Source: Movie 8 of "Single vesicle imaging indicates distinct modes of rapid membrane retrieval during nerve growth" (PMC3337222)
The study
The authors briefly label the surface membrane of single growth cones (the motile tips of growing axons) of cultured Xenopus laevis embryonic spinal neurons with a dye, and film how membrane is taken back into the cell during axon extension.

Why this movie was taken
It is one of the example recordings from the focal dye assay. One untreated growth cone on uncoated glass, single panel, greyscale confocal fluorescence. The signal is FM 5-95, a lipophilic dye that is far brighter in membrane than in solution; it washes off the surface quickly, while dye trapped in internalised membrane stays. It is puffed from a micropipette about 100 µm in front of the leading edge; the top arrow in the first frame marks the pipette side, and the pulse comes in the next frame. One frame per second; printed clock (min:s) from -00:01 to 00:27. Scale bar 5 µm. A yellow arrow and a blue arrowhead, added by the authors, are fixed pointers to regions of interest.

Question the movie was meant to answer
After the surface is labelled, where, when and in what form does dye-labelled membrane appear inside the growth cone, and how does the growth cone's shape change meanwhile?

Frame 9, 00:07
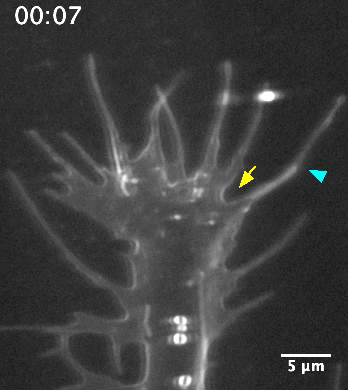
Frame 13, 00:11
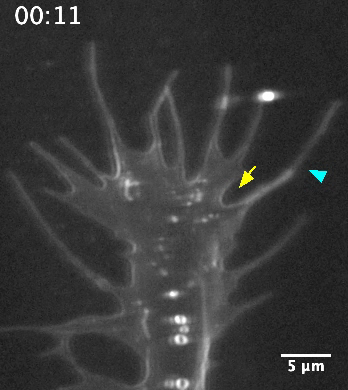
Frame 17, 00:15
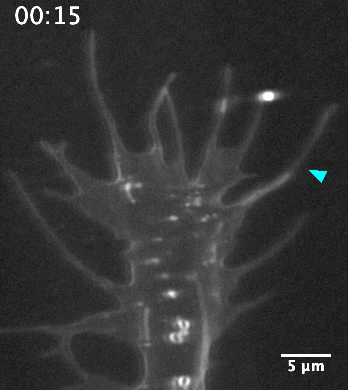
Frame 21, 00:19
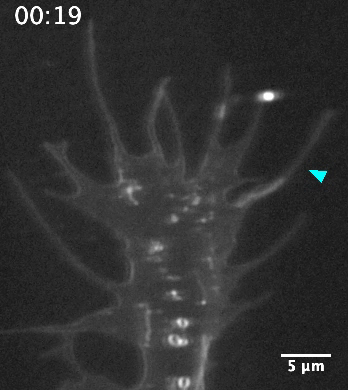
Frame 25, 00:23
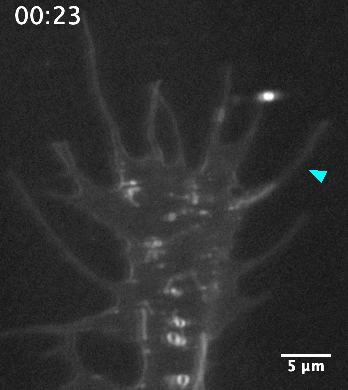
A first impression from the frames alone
Internalised compartments near the margin stay put while neighbouring filopodial structures move inward. Seen: from 00:07 to 00:27 the spots behind the cleft and the branched cluster shift by about 0.5 µm or less. Over the same time the filopodial swelling drifts in by about 2 µm and the rod by about 3.5 µm. Known: growth-cone periphery has retrograde actin flow, which weakens toward the transition zone. Inference: if these compartments rode that flow they should have moved 2-4 µm. They seem uncoupled from it, perhaps held at the transition zone, at adhesions or in an actin-arc meshwork, so uptake may be followed by tethering rather than rearward transport. A fold still attached to the surface and pinned to the glass would look the same.

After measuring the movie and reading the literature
Growth-cone membrane packets drift inward; some then stop
In one growing nerve tip, most of the dye-filled structures tracked near the edge, including the cluster said to be still, drift inward about as fast as a swelling on a neighbouring spike, and two were seen to move in and then stop.

The claim was that dye-labelled compartments near this growth cone's margin stay still while filopodial structures slide inward, so that uptake is followed by tethering. What would settle the mechanism, actin flow at the spots, was not imaged. An unselected test of speed against depth found no significant gradient in Movie 8, Movie 6 or Movie 4. My alternative is therefore also partly inference.

What is seen is firmer. A bead on the glass is fixed to 0.05 µm, so motion is real. The swelling moves 2.0 µm in 20 s and the rod about 3.8 µm, as stated. But the branched cluster moves too: 1.7 µm for its body, 1.9 µm for its tail, 5.0-5.7 against 6.0 µm/min for the swelling. Its kymograph and automatic tracks agree that it moves, though one spot newly beside it goes slightly forward.

Of five compartment-like objects tracked by hand, four move inward for part of their record and two, the right cluster and spot B, then stop. The main cleft spot does rest for frames 13-22, but it steps or swaps identity before and after. So a local pause is confirmed for a few spots, while immobility of the group is not.

The likeliest reading is that the moving cytoskeleton carries these structures in and fades further back (0.6). Holding after arrival (0.2), edge retraction (0.1) and tethering at birth (0.1) remain. The branched cluster may be a surface fold, as it starts joined to a filopodial base.

Other movies are mixed. Three of four untreated ones show a marginal structure moving in with a deeper one still: Movie 6 clearly, Movie 2 weakly, and the dextran movie by converging, slowing paths. Movie 4 goes against it: none of four hand tracks and none of sixteen automatic ones moves in appreciably. In Movie 6 one spot at a filopodial base also fails to move rearward. The cytochalasin movie was not informative.

The source paper already reports tubules moving near 10 µm/min, centripetal transport of most peripheral vesicles with fusion near the transitional or central domain, and stationary central compartments. Its Figure 9A shows this rod. Flow slowing at a boundary is known in fibroblasts, though it was absent without adhesions; a transition zone receiving peripheral actin is known in growth cones.

Verdict: the key stationary example is wrong, uncoupling is not supported, and the rest is a small instance of known transport. Interest is low.

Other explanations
1. Held where they form, uncoupled from flow (reader's view): 0.1. Against: 4 of 5 objects here move in; the branched cluster keeps pace with the swelling. For: cleft spot still for 9 s; S4 ridge and spots still.
2. Carried in, then actively held at adhesions, arcs or microtubules: 0.2. Cannot be separated from loss of flow without an actin channel.
3. Motion is mainly whole-edge retraction or membrane pulling, not actin flow: 0.1. For: left filopodial crotch moves 4.5 µm/min with the branched cluster. Against: spots inside the body also move.
These three and the main explanation (0.6) sum to 1.
Separate questions: branched cluster is a surface fold rather than internal, about 0.5 (it begins joined to a filopodial base; it moves either way). Stage drift, under 0.03. Identity swaps: likely for the cleft spot, unlikely for the shape-retaining cluster.

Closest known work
Nearest: PMC3337222 (opened, the source): retrograde transport of peripheral endocytic compartments near 10 µm/min, fusion near the transitional or central domain, stationary central structures. Left as new: only the tracks of two objects moving and then stopping in this one movie.
PMC3281045 (opened): actin flows rearward to a transition zone with buckled filopodial roots in Aplysia growth cones; actin, not endosomes.
PMC2535565 (opened): in fibroblasts flow falls from about 6.2 to 2.4 µm/min at the lamellipodium-lamellum boundary; on poly-lysine without adhesions flow was uniform, with no transition. Different cells. That last point is a caution for growth cones on uncoated glass.
PMC6225807 (opened, only reference-list passages returned): no test. PMC2173029 (attempted, not in the open collection).

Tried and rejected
Stage drift (bead fixed). 'Central spot' tracker locked onto an axonal vacuole, dropped. Full-length cleft-spot track rejected for jumps. Branched-cluster centroid after frame 21 rejected because a new spot joins it. Automatic speed-depth test in 5 movies: no significant inward slowing in the three untreated movies with tracks, no tracks in S2; the strong S10 correlation (rho -0.98, 8 tracks all within 2 µm/min) is not used, since two depth groups and possible debris drive it. S4 tubule moved forward at 3.3 µm/min and its deep spot at 1.4, opposite to inward flow seen from the front. DIC movies not opened.

